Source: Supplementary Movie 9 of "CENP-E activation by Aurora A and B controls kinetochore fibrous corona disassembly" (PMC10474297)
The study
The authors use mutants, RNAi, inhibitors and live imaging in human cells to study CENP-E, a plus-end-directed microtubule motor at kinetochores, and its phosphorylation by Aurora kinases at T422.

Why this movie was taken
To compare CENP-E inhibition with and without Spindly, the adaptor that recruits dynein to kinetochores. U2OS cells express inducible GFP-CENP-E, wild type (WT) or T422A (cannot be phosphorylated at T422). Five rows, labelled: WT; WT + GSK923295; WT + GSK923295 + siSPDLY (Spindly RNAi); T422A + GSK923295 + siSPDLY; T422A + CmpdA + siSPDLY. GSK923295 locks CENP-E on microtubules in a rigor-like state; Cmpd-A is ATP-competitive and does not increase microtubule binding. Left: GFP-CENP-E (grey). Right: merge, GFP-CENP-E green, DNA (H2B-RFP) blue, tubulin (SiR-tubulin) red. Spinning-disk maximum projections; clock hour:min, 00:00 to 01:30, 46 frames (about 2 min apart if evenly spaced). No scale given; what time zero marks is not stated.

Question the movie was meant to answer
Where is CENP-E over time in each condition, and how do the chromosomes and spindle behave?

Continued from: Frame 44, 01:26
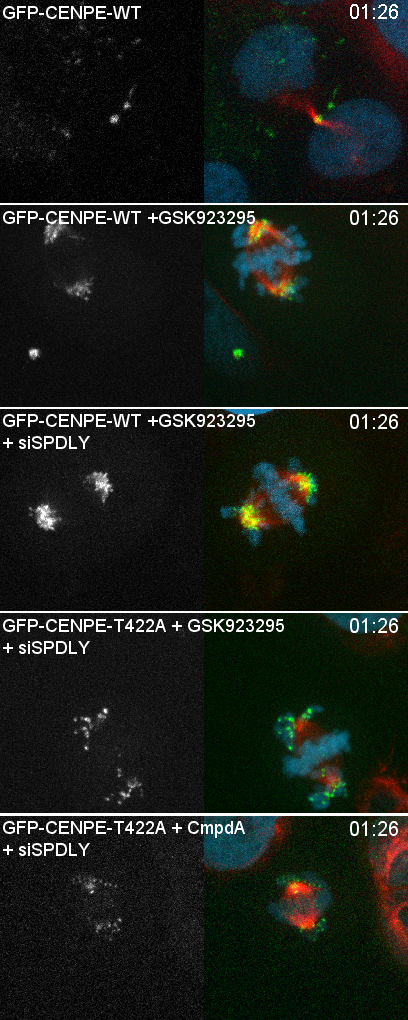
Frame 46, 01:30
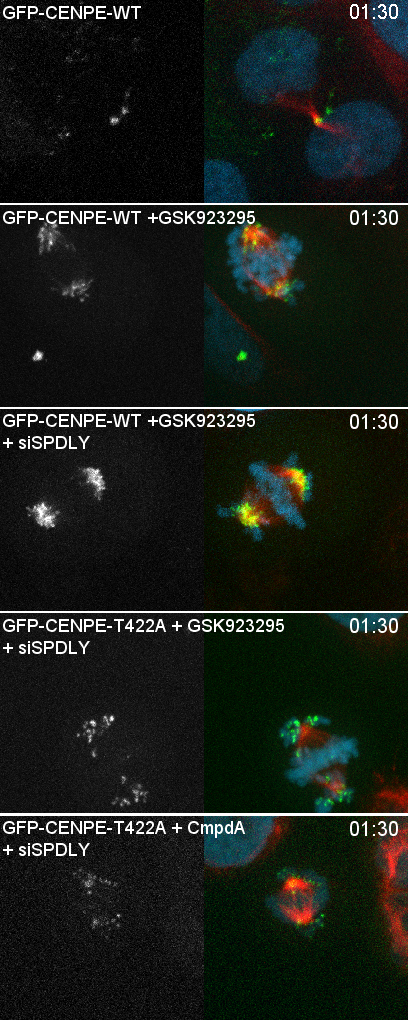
The inhibited cells end the movie still arrested, with their distinct CENP-E patterns little changed over these last four minutes. With WT motor, GSK923295 and Spindly, the rough chromosome band of 01:26 loosens into a broader mass filling the space between the poles. Either congression there remains unstable or the spindle has tilted; its polar CENP-E stays dim and partly fibrous. Without Spindly, the matching WT cell keeps its plate, slightly broadened, and far brighter polar clusters.

In T422A + GSK923295, one CENP-E-positive punctum near the plate shifts back and forth relative to its polar group, but the other polar kinetochores stay stranded, so this is not clear congression. T422A + CmpdA likewise keeps polar puncta, so stranding does not need rigor binding. Nor does it need an inhibitor: T422A cells left undrugged strand polar chromosomes in companion movies, and T422A mimics CENP-E loss in congression assays (PMC12540835). No inhibited cell reaches anaphase, consistent with a maintained checkpoint.

Untreated WT retains CENP-E at the midbody between persistent bridge microtubules, so abscission is not seen before the movie ends.

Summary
CENP-E carries chromosomes toward microtubule plus ends, while Spindly-dynein pulls poleward and strips the corona. CENP-E reached chromosomes at an inferred envelope breakdown between 00:02 and 00:16 in every cell. Untreated WT gathered its chromosomes into a plate by 00:14 and lost most kinetochore CENP-E; one late chromosome, still CENP-E-bright, sat apart at 00:18–00:20 and appeared to join by 00:22. It entered anaphase by 00:32 with CENP-E at the midzone, then at the midbody from 00:38 to the end.

With GSK923295 and Spindly, WT motor briefly marked kinetochores, coated the spindle by 00:20–00:22, and accumulated at the poles from 00:26. After Spindly RNAi, rigor-locked WT motor stayed in bright kinetochore puncta that crowded into polar clusters by 00:18–00:20, with streaks reaching inward; a plate formed by about 00:56, loosened by 01:14 and re-formed. Both T422A cells split into bright polar kinetochores and an equatorial plate, which lost CENP-E between about 00:16 and 01:02. The T422A + CmpdA plate then broadened as its poles drew together, by tilt, shortening or both. No inhibited cell entered anaphase by 01:30, consistent with polar chromosomes sustaining the checkpoint.

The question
The movie shows clearly where CENP-E goes in these five cells, but explains why only partly. Comparing the two WT + GSK923295 cells at 00:20–00:32 supports Spindly promoting transfer of motor from kinetochores to spindle and poles; after RNAi it remains largely punctate at polar kinetochores. Elsewhere, polar accumulation after GSK923295 needs dynein (PMC7617963). The paper's companion movies add two limits: Cmpd-A also sends WT motor to the poles, so rigor is not required, and GSK923295 loads spindles whose chromosomes are already aligned, so direct binding contributes. Polar chromosomes strand in T422A cells with either inhibitor (00:20, 00:32, 01:02), but T422A alone does the same in companion movies, so the inhibitors' added effect is unknown. Untreated WT alone divides (00:32). Each condition is one cell, and knockdown and expression are unmeasured.

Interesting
First, aligned T422A kinetochores lose CENP-E despite Spindly RNAi while polar ones in the same cell stay much brighter (00:20–01:02), and a companion movie shows the same without inhibitor. Attachment may release corona by another route, or Spindly may be incompletely depleted. The loss is clear; its route is uncertain. Spindly knockout or acute dynein inhibition, with attachment markers, would test this.

Second, WT kinetochores pack tightly onto the poles after GSK923295 and Spindly RNAi, whereas T422A ones sit more separately behind them (00:32, 01:02). Rigor tethering could explain this, but a companion WT + Cmpd-A + Spindly RNAi cell also crowds kinetochores poleward, so rigor may only tighten the packing. Confidence is low, because expression differs visibly. Matched expression and cold-stable microtubule imaging would help.

Third, both WT + GSK923295 cells begin with perinuclear rods that mostly vanish before kinetochore loading. Rigor motors may mark, or even stabilise, a subset of interphase microtubules. The rods are clear, but their microtubule identity is not, since tubulin is faint there. Co-imaging acetylated or detyrosinated tubulin, with drug washout, would test it.

